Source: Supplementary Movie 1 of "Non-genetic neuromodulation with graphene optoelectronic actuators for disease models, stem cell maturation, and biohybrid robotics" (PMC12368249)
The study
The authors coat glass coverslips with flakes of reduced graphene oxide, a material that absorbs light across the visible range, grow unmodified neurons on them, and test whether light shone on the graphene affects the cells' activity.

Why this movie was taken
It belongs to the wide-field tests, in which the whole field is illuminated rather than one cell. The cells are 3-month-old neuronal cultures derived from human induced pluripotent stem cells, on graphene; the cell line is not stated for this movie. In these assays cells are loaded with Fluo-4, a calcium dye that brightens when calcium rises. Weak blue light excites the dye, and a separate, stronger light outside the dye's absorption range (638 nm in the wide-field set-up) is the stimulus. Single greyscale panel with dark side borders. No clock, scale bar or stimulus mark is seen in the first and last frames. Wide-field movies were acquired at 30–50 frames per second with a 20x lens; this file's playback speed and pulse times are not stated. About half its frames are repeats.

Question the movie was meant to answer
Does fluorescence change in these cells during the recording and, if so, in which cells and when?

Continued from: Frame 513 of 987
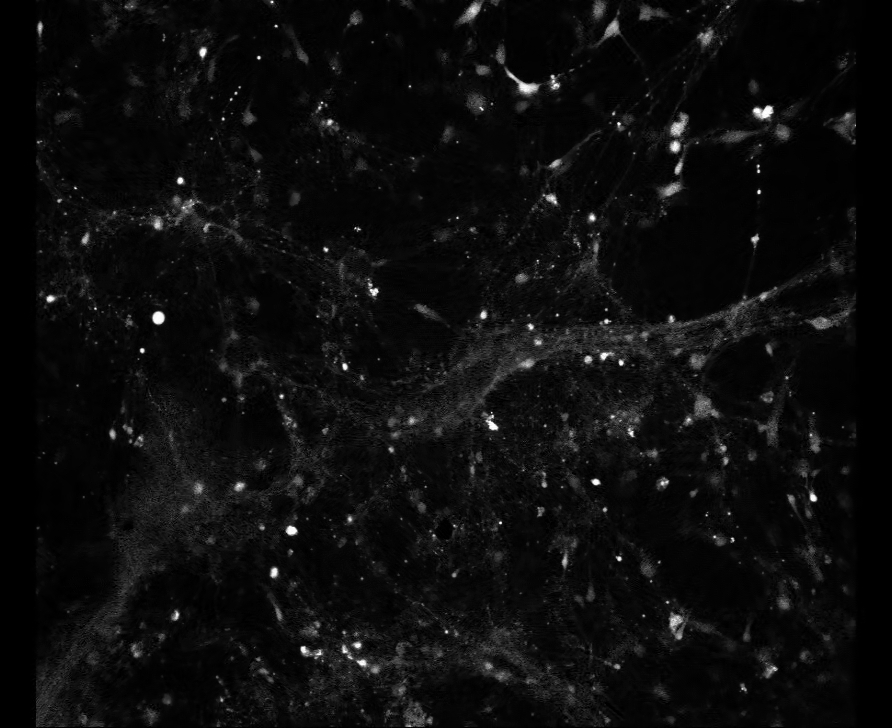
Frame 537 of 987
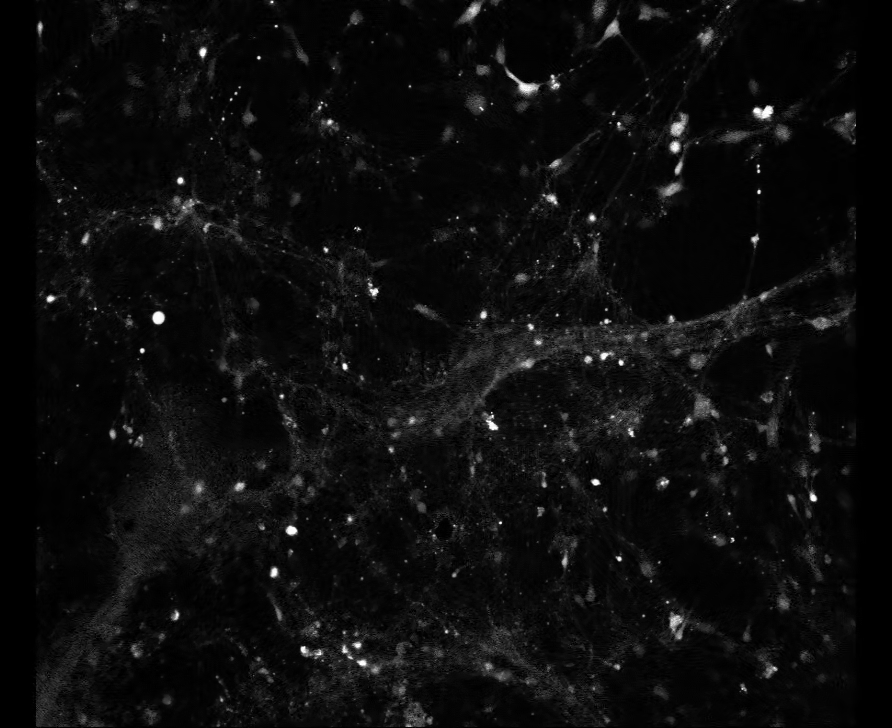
The hazy neurite mass brightens a ninth time, from frame 517 to 523, by nearly 60%, the largest rise so far. The mass, the broad band leading from it, the embedded soma and the small bodies at the edge rise together with no travelling front, and all are at rest by frame 525.

The thick tract gains about 15% where it frays and less farther along. Even a cell-free gap far from the mass gains about a tenth of its faint signal. Calcium cannot rise where there are no cells, so scattered or leaked light must contribute at least a little everywhere. The rise is strongest in the mass, perhaps because thick tissue or unevenly deposited graphene scatters or re-emits more of the stimulus light, or because its neurons respond as well.

The exact beat makes a programmed light source the likely pacemaker. Without a visible decay, however, I would not call the rise a calcium transient.

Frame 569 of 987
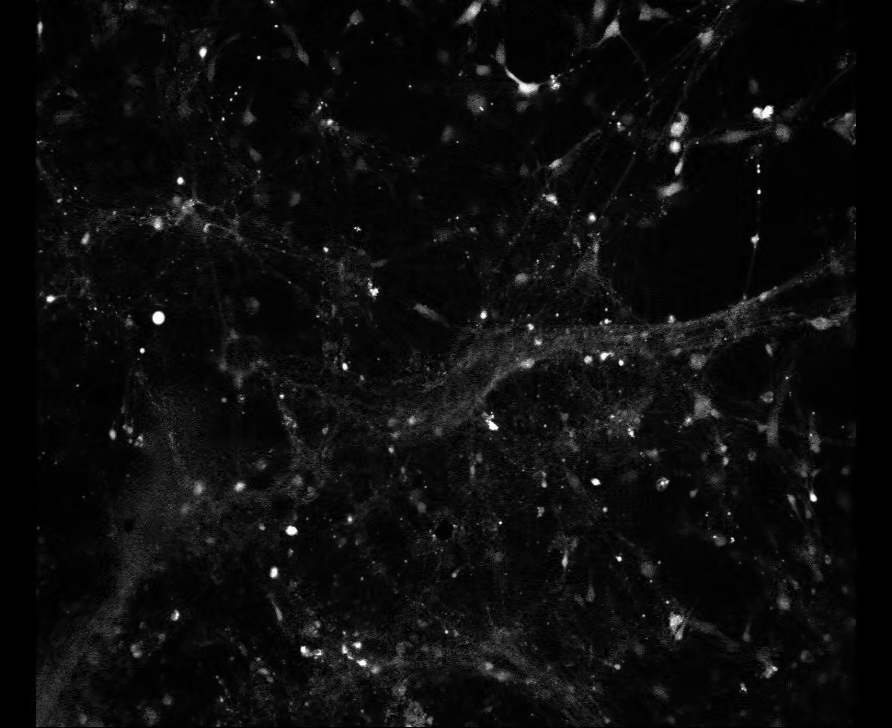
The hazy neurite mass goes through a tenth rise on the same beat, from frame 551 to 555, by just over 50%, and is at rest by 557. The mass, its leading band, the embedded somata and fine structures at its edge brighten and dim in one step, and the thick tract and the mesh follow faintly.

The embedded somata are no slower than the surrounding haze. Neurons driven through synapses, or cells with different calcium buffering, would be expected to peak and recover at different times. This unison is what light added during a pulse would give, although near-simultaneous calcium entry at every site is not excluded if each image spans a long time.

The glow also reaches the dark, cell-poor ground beside the mass, which again points to scattered light. The bright elongated cell scarcely changes, so altered excitation of the dye is not the cause.

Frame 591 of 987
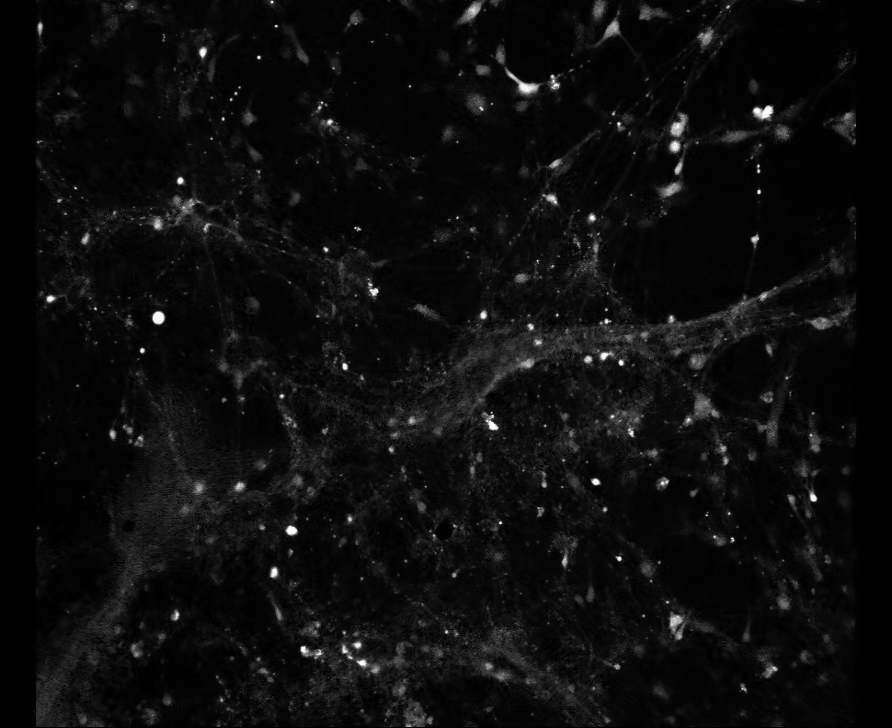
The hazy neurite mass brightens an eleventh time, from frame 583 to 589, and by about 70%, the most so far. The mass and its leading band are fully at rest again at frame 591. Small bodies along the mass's outer edge and beside the dark gap within it, almost invisible at rest, stand out several-fold brighter, and the embedded soma and its thin process rise too.

The appearance of discrete bodies invites a reading as recruited neurons. They have, however, been present at earlier beats in proportion to the haze, and they switch off in the same image as it does. Bodies that carry little resting Fluo-4 could be lightly loaded cells with a large calcium response, or graphene fragments and debris that scatter the stimulus light; their shape does not decide.

The thick tract gains a little over a tenth and the elongated cell hardly anything. The larger rise could mean growing recruitment or simply a brighter pulse, since distant parts of the culture also brighten somewhat more.

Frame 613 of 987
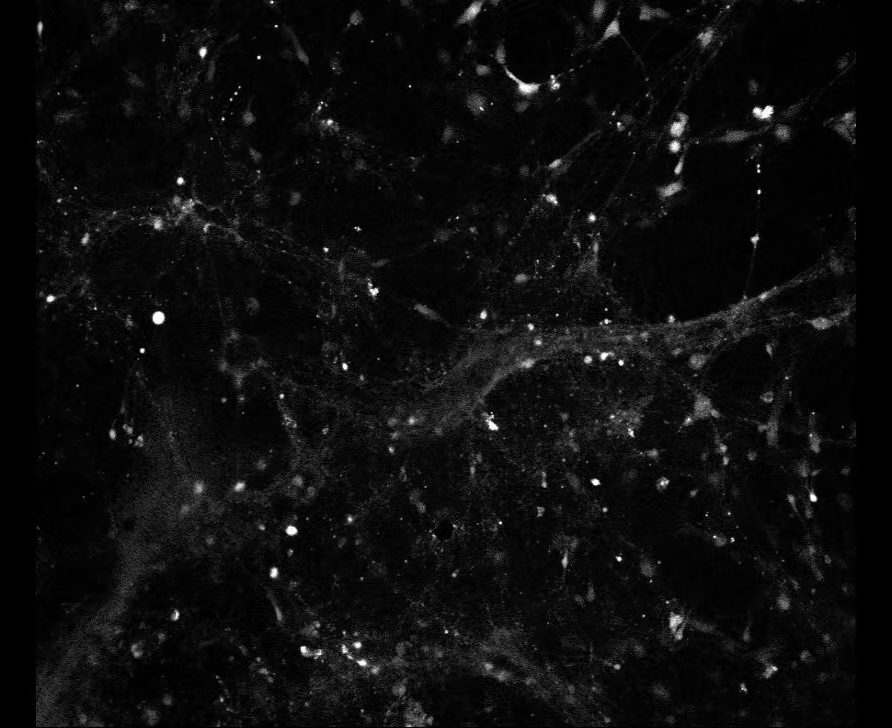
The network did not visibly change. The hazy mass, its leading band and embedded somata stay at rest, as do the thick tract, the bright elongated cell and the somata and mesh below the tract, so calcium entry and clearance appear balanced as far as the dye can report. The interval falls between beats, with the next due just after frame 613.

Even after one of the strongest rises, the mass starts this interval at its resting level. A large calcium load would be expected to take longer to clear, so this is further evidence that most of the extra signal exists only while the pulse is on.

Partway through, the grain coarsens abruptly across tract and mesh together while the cells stay equally bright. That is a step in video encoding and says nothing about the neurons.

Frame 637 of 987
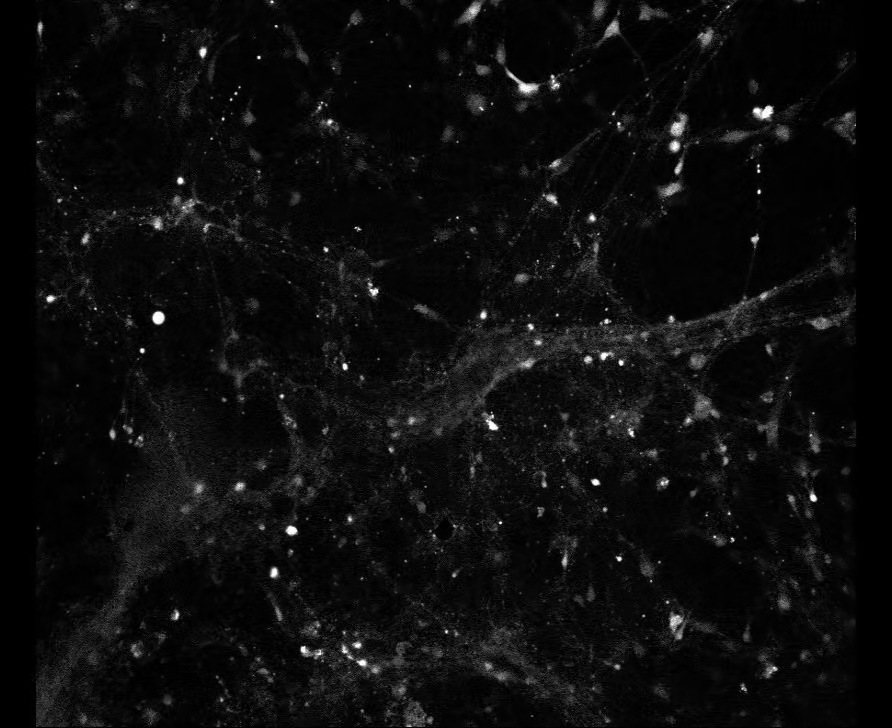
The hazy mass brightens a twelfth time, from frame 617 to 623, by about 70%, matching the previous rise, and is at rest by frame 625. The mass, the broad band leading from it, the embedded soma with its thin process, the edge bodies and the near side of the ring-like cluster all rise and fall together; the cluster does not lag. The onset is 34 frames after the last, on the usual beat.

The discrete structures that join in make this look like a shared burst, and voltage-gated calcium entry may contribute. Three things argue that stimulus light, or a glow it excites, dominates. The rise is square and leaves no tail. Cell-free ground brightens with it. And distant, weakly affected parts of the culture have varied in strength from beat to beat together with the mass, as one shared light level would produce.

The last two rises are the largest. That could be growing recruitment, but earlier sizes went down as well as up. Between the end of this rise and frame 637 the network is quiet.

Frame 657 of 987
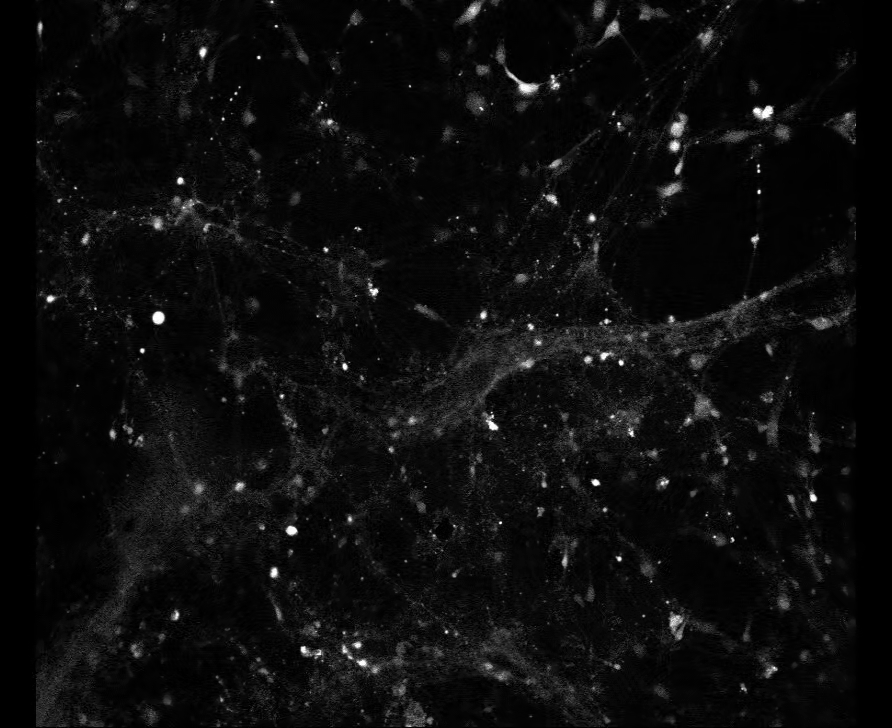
The neurons stay quiet, and for the first time since the rises began a beat is missed. At 33-frame spacing the mass should have brightened around frame 650, yet the mass, its leading band and the embedded soma remain at rest. The ring-like neurite cluster also holds its level, with no calcium tail from the last rise.

The thick tract, the somata and neurite mesh below it, and the bright elongated cell keep their brightness; only the grain fluctuates. The preceding rises therefore left no lasting calcium load and no visible late activity.

An abrupt stop after twelve evenly timed rises is what the end of a light-pulse train would look like. A neuronal pacemaker could also fall silent, for example through synaptic depression, but it would more usually slow or weaken first, and the last two rises were the largest.

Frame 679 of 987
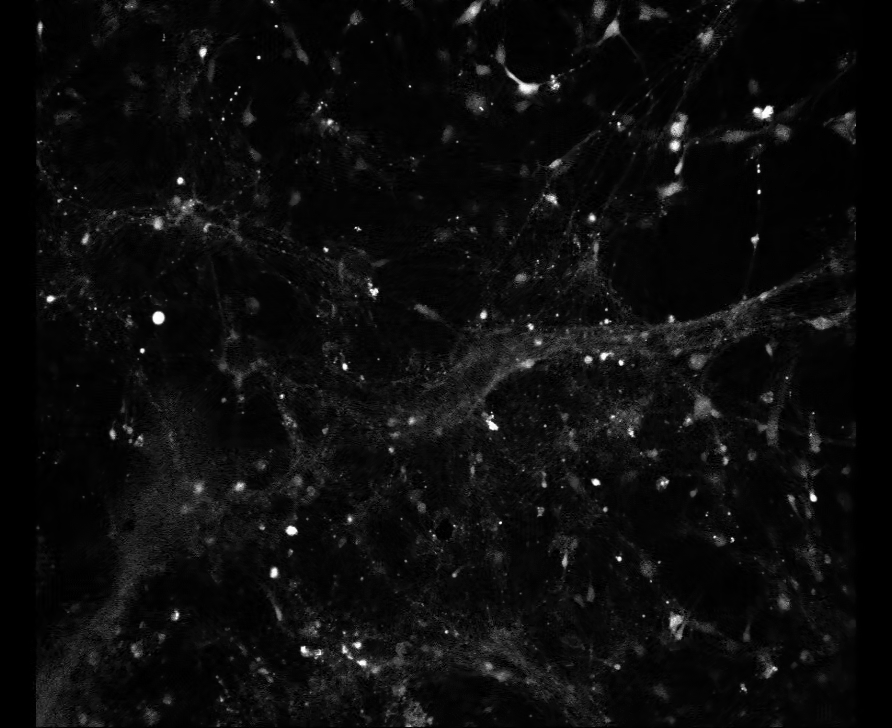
The neurons stay quiet, with no change in the hazy mass, its leading band, the embedded soma or the ring-like neurite cluster. Across the thick tract and the mesh below it the small somata hold steady, so calcium entry and clearance again appear balanced.

No beat was due within this short interval: one was missed around frame 650 and the next would fall just after frame 679. The quiet therefore adds little to the question of whether the sequence has ended. It does show that nothing delayed follows the last rise, such as a slow calcium wave or an after-burst carried along the tract, at least at the size this dye can show.

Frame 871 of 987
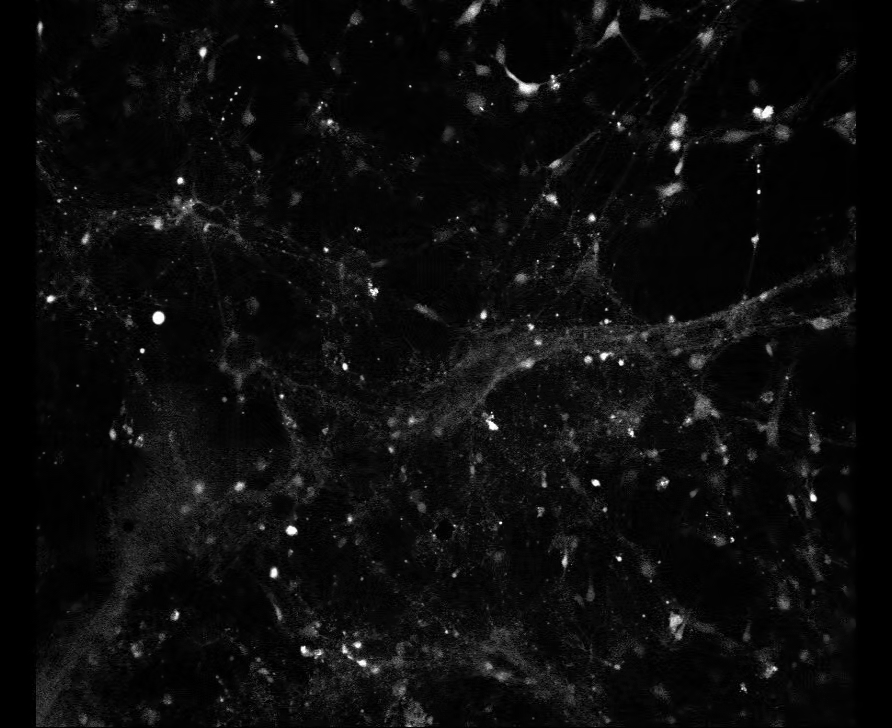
The neurons stay at rest throughout this long interval. The hazy mass shows no rise anywhere in it, although six would have occurred at the earlier beat, so the sequence did end with the twelfth. The thick tract, the small somata and mesh below it, and the elongated cell show no transient of their own.

A clean, permanent stop fits a programmed train of light pulses better than spontaneous bursting, which would be expected to resume or become irregular. It also means that the pulses started no self-sustaining activity visible with this dye.

Brightness drifts down by a few per cent in the dim tissue and in cell-free ground alike, hardly at all in the brightest cells, so this is background fading with mild bleaching rather than calcium loss. I see no swelling or loss of cells that would suggest acute damage, though the two-lobed body beside the neurite bundles has drawn its side lobe in.

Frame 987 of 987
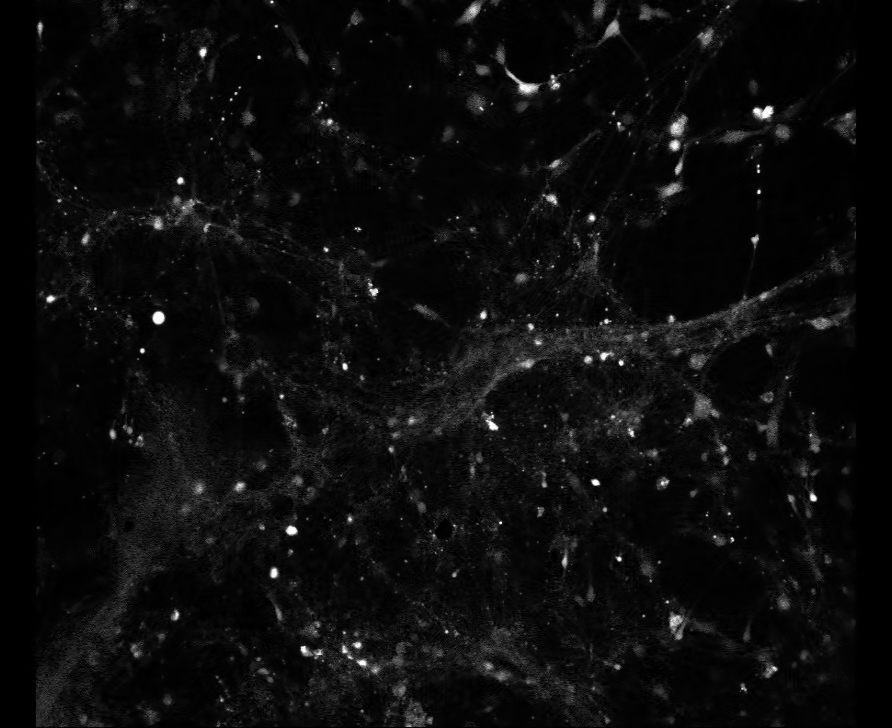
The neurons end the recording at rest. No Fluo-4 rise occurs in the mass, the tract or the mesh in this interval, in which four more beats would have fallen. An abrupt smoothing of the faint mesh about thirteen frames before the end leaves the cells equally bright, so it is video encoding rather than calcium clearance. The mass finishes about 1% fainter, in line with the general fading, and the elongated cell holds steady.

Across the movie, the only convincing change is a train of twelve evenly spaced, square rises between frames 251 and 623. They are strongest in and around the hazy mass, fainter in the tract and mesh, and faint even in cell-free gaps. Their timing very probably marks the light pulses. Synchronous calcium entry into the neurons of the mass may contribute, but the signal has no decay and no lag between cells, so stimulus light or a glow it excites is the simpler source. A control on bare glass, or with firing blocked, would be needed to tell them apart.

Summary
Three-month-old human iPSC-derived neurons, with scattered somata, a thick neurite tract and a separate hazy, probably multilayered mass, rest for the first 250 frames. The mass then brightens twelve times, starting every 33.3 frames, from frame 251 to frame 623, and never again. Each rise lasts about seven frames, adds roughly 40–70% to the mass and ends as abruptly as it begins. The embedded somata, the broad neurite band, small bodies at the edge and the near side of the ring-like cluster follow in step. The tract and mesh gain roughly a tenth, and cell-free gaps also gain a little. The brightest dye-loaded cells hardly change.

The fixed timing very probably marks the stimulus pulses. In neurons generally, firing opens voltage-gated calcium channels, and Fluo-4 then fades slowly as calcium is cleared. Here there is no tail and no lag between cells, so stimulus light or a glow it excites is the likelier main source. Calcium entry beneath it is not excluded.

The kymograph crosses a two-lobed body beside the neurite bundles. Its lobes change shape and trade brightness while its total signal falls only about 6%, so it is neither losing its dye nor showing a calcium transient. Dim tissue and cell-free ground fade slowly together.

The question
Fluorescence does change: in and around the hazy mass, during twelve evenly spaced windows beginning at about frames 251, 283, 317, 351, 383, 417, 451, 483, 517, 551, 583 and 617. Weaker changes in the same windows occur in the thick tract, the mesh and even cell-free areas. The elongated cell and the round bright bodies barely change. No evident transient appears outside the windows, before the train or after it, although a brief rise of up to about 20% in a single cell could easily be missed. In brain slices loaded with Fluo-4, fast neuronal signals were only 1–3% [PMC11727817].

The rises are therefore tied to a clock, most probably the light. Whether they are neuronal calcium responses is not settled. In another movie of this study, of 3-week-old neurons given one local light pulse, a responding soma's Fluo-4 roughly triples, takes hundreds of frames to fall and differs in timing from its neighbours, though frame timing may differ. The present rises do not behave like that.

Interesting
First, the rises are square and clocked, with no decay in any region examined. I am very sure of this, and fairly sure that light reaching the camera contributes, because cell-free ground brightens too. Raw data at full frame rate, a pulse with the blue excitation off, and dye-free cultures would show how much signal is not Fluo-4. Tetrodotoxin or calcium-free medium would show how much is neuronal.

Second, the rises concentrate in one mass and include bodies almost invisible at rest. Those may be lightly loaded but strongly responding neurons, or thick tissue, debris or graphene that scatters the stimulus light. My confidence in either is low. Graphene-coverage and reflected-light images, and a neuronal marker, would decide.

Third, the last two rises are nearly twice as large as the smallest, but sizes fall as well as grow along the train. Distant regions vary together with the mass, which suggests a shared light level or image scaling more than growing recruitment. Confidence is moderate. A record of the pulse power, and trains of different power and spacing, would test this.

